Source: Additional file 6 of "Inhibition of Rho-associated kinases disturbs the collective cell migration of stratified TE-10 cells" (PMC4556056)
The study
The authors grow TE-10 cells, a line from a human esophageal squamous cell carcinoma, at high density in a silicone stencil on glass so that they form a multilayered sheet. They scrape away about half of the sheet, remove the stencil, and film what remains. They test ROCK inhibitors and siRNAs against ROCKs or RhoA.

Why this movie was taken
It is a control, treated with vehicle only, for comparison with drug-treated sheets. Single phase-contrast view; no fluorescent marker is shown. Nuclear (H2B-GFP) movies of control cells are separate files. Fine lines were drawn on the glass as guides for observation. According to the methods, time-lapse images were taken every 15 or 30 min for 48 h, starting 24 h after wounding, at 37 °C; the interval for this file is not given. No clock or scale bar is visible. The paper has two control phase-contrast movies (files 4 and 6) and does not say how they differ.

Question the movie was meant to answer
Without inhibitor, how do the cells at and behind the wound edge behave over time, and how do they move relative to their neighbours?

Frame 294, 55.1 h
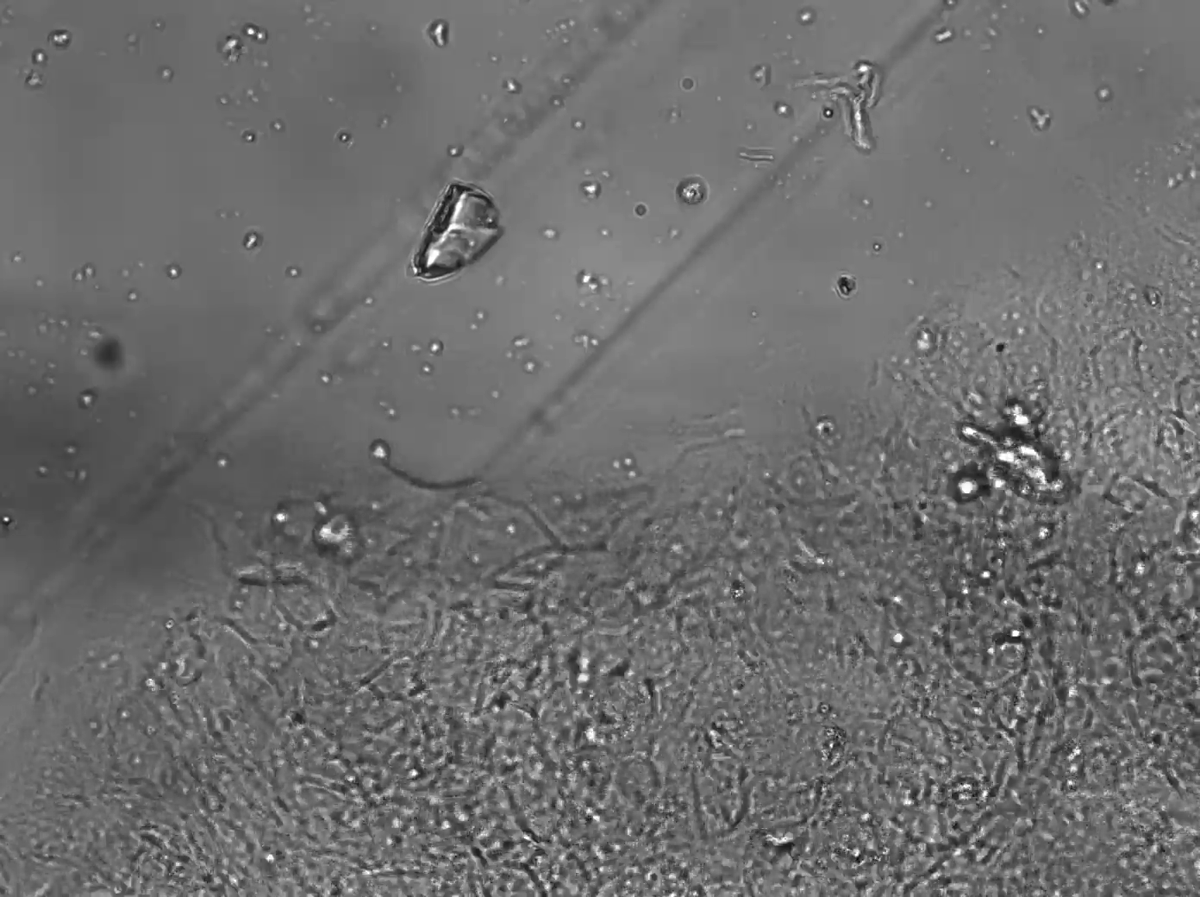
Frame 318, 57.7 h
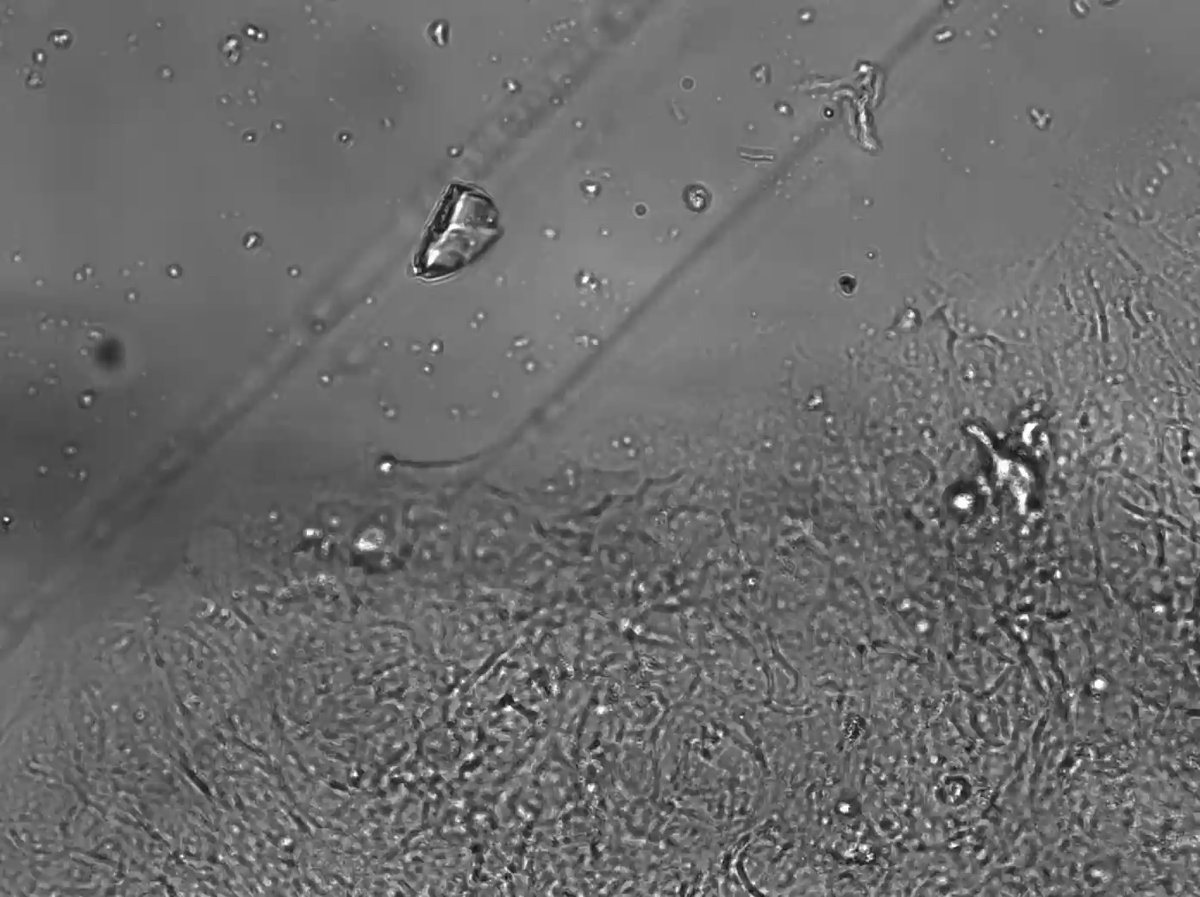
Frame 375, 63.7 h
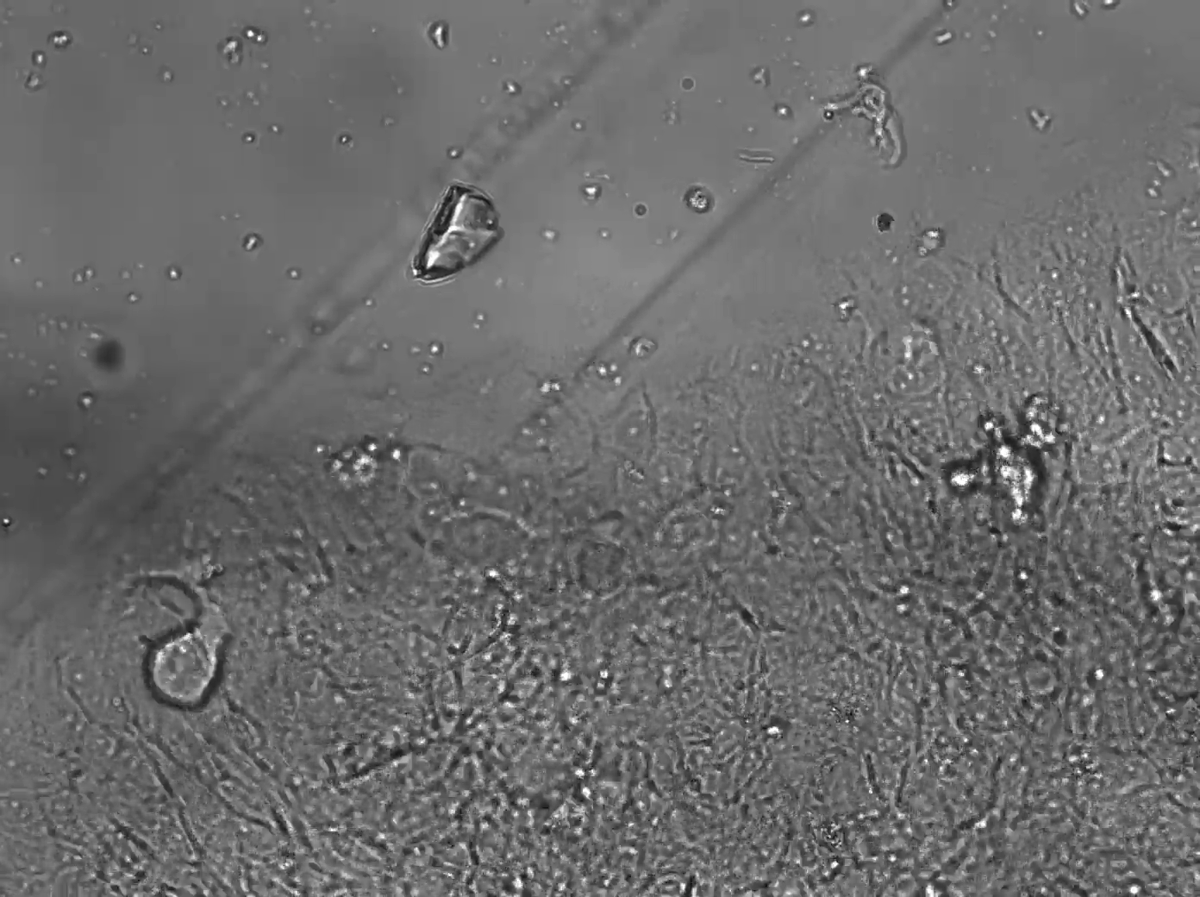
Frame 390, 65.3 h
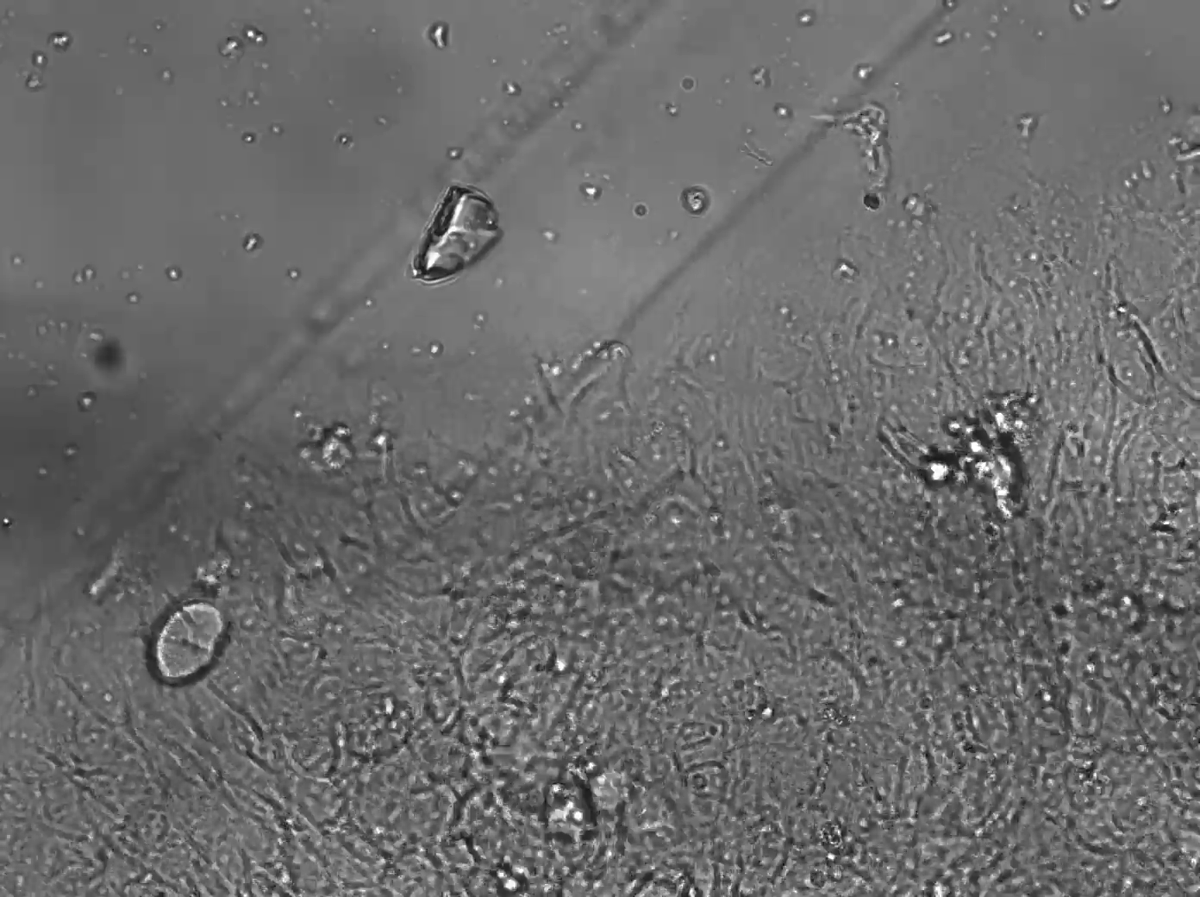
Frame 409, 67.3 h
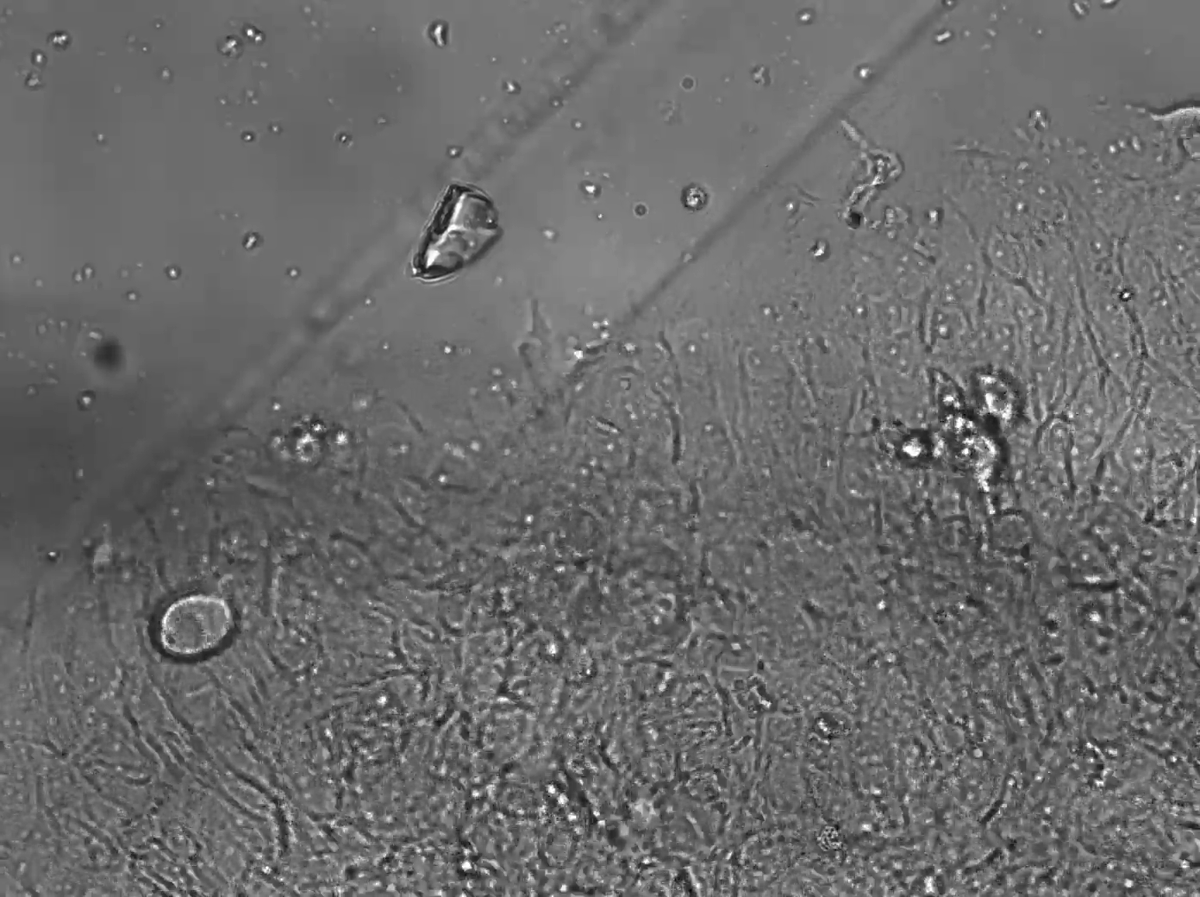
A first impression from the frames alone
The advancing sheet appears to sweep glass debris into an aggregate at its edge. Particles that sit still on the glass for up to 30-40 h move or vanish one by one as the margin nears. A C-shaped particle and one on the guide line shift toward the sheet at about 54-57 h, before a distinct cell edge covers them. One central particle stays fixed until about 66 h, shifts by 68 h and is then gone. Meanwhile the bright cluster gains a ring of small satellites, and the bead from the central arc moves in beside it by about 67 h. Particles farther out never move. Epithelial cells can collect surface particles by retrograde flow and phagocytosis, so this refractile cluster may be partly gathered debris rather than dying cells, which would change its use as a motion marker. That the lost particles became the satellites is an inference.

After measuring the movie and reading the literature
A few glass specks join a migrating sheet
In one movie of cancer-derived epithelial cells creeping over glass, specks that had sat still for a day or more left their places as the sheet's front neared, and a few could be followed into small clumps that rode with the cells, two of them ending at a bright cluster that was already there.

Two results count against the strong form of this finding. A population test for movement toward the sheet failed: 20 of 30 displaced specks lay on the sheet side, but so did 79% of chance new blobs at matched empty points. And none of three other phase movies repeats it clearly; in the Y27632 movie specks far from the sheet were lost too (15 of 16). The mechanism cannot be tested on phase images 30 min apart.

What stands is narrower. The bare glass carries specks that hold still while the field drifts only 2-3 px. As the sheet advances, 42 of 43 specks lying within 80 px of where nuclei finally arrive leave their places, against 5 of 40 beyond 120 px, and they go in order of distance (Spearman 0.73, n=56). At departure the nearest nucleus is typically 91 px away, so only a thin front can be touching them (inference). Displacement is real for part of them: a new blob appears nearby at 30 of 56 departures, against 11% at matched points. The other 26 may simply be buried or out of focus.

Five events were followed by eye. Three move rearward at first and two sideways; two end beside the left bright cluster. They were hand-picked.

The cluster claim is half right. The matched nuclear movie of the same field shows the left core has no GFP contrast (-3.9, against 20.4 for neighbouring nuclei), so it is not a fresh condensed nucleus, though old remains are possible. It was in the sheet by about 37 h, before the followed specks came, so they did not create it. Its satellite excess over control rings appears only late (4.7 versus 1.9; earlier 3.2 versus 3.8). The dense-end cluster is GFP-bright (74-96), and Additional file 3 shows similar clusters bright in the nuclear channel. So one of two clusters here may be partly debris; the other is better read as cell remains.

The source paper does not mention this in the text read, in Figs 1, 2, 3, 5 or in Additional files 2 and 3. The behaviour is known: spreading monolayers clear particles and debris (PMC5691206), and lamellipodia carry bound beads rearward (PMC5299216). What is left is a new setting, in one movie. The practical lesson is modest: check a nuclear channel before calling a bright edge cluster either dead cells or debris.

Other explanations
Burial or focus loss without motion. For: 26/56 departures have no displaced successor; a dark ring at about (503,630) never moves as cells pass (may be optical dirt); the population direction test is negative. Against: 5 followed displacements and 54% versus 11% new blobs. Sole cause 0.08; contributor, likely.

Satellites are blebs of one dying cell. For: refractile irregular core; Additional file 3b shows bright phase clusters near the margin that are also very bright in the nuclear channel, as is the dense-end cluster here. Against, for the left cluster: no GFP contrast and 2 specks seen arriving. Sole cause 0.15; some satellites may be blebs.

Pushing by the edge, or medium flow. For: loose beads drift; 2/5 first steps are sideways; specks far from the sheet are also lost in file 12 (15/16). Against: 3/5 followed events first go rearward, and most far specks in this movie stay. 0.1.

Stage drift or duplicate frames. Drift 2-3 px against moves of 13-90 px. 0.01.

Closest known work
PMC5691206 (opened; How gluttonous cell aggregates clear substrates coated with microparticles, 2017) is nearest: a monolayer spreading from an aggregate clears 0.8-1 um particles, edge cells fill with them, and a video shows phagocytosis of cell debris by the film. Same: the edge of an advancing sheet clears and gathers particles, debris included. Differs: S180 mouse sarcoma cells on fibronectin with seeded beads. Left as new here: only a different system (stratified human squamous carcinoma sheet, incidental specks) and the joining of a few specks to a pre-existing body.

PMC5299216 (opened): a bead bound near the lamellipodial edge of a 3T3 fibroblast is carried rearward. Same direction as 3 of the 5 followed events; differs in single cells and trap-placed beads.

PMC2195451 (search opening only): phagokinetic-track assay.

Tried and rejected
Automated sheetward direction: no excess over matched empty points (67% versus 79%; cos>0.5 63% versus 56%). The unmatched 12/861 control was replaced by a matched one (128/1120). Low-threshold blob tracking gave compression noise; the stricter tracker hopped between neighbours. Core template tracking before frame 106 latched onto other structures. Phase-texture correlation could not fix the time lag of file 7; pairing rests on 96 images in each file, the same bead at 24 h and the later dense-cluster match. Departure test in files 4, 12 and 8: small, not sheet-specific, and no specks, respectively; in file 6 this looser version gave 43/43, 31/31 and 29/97.

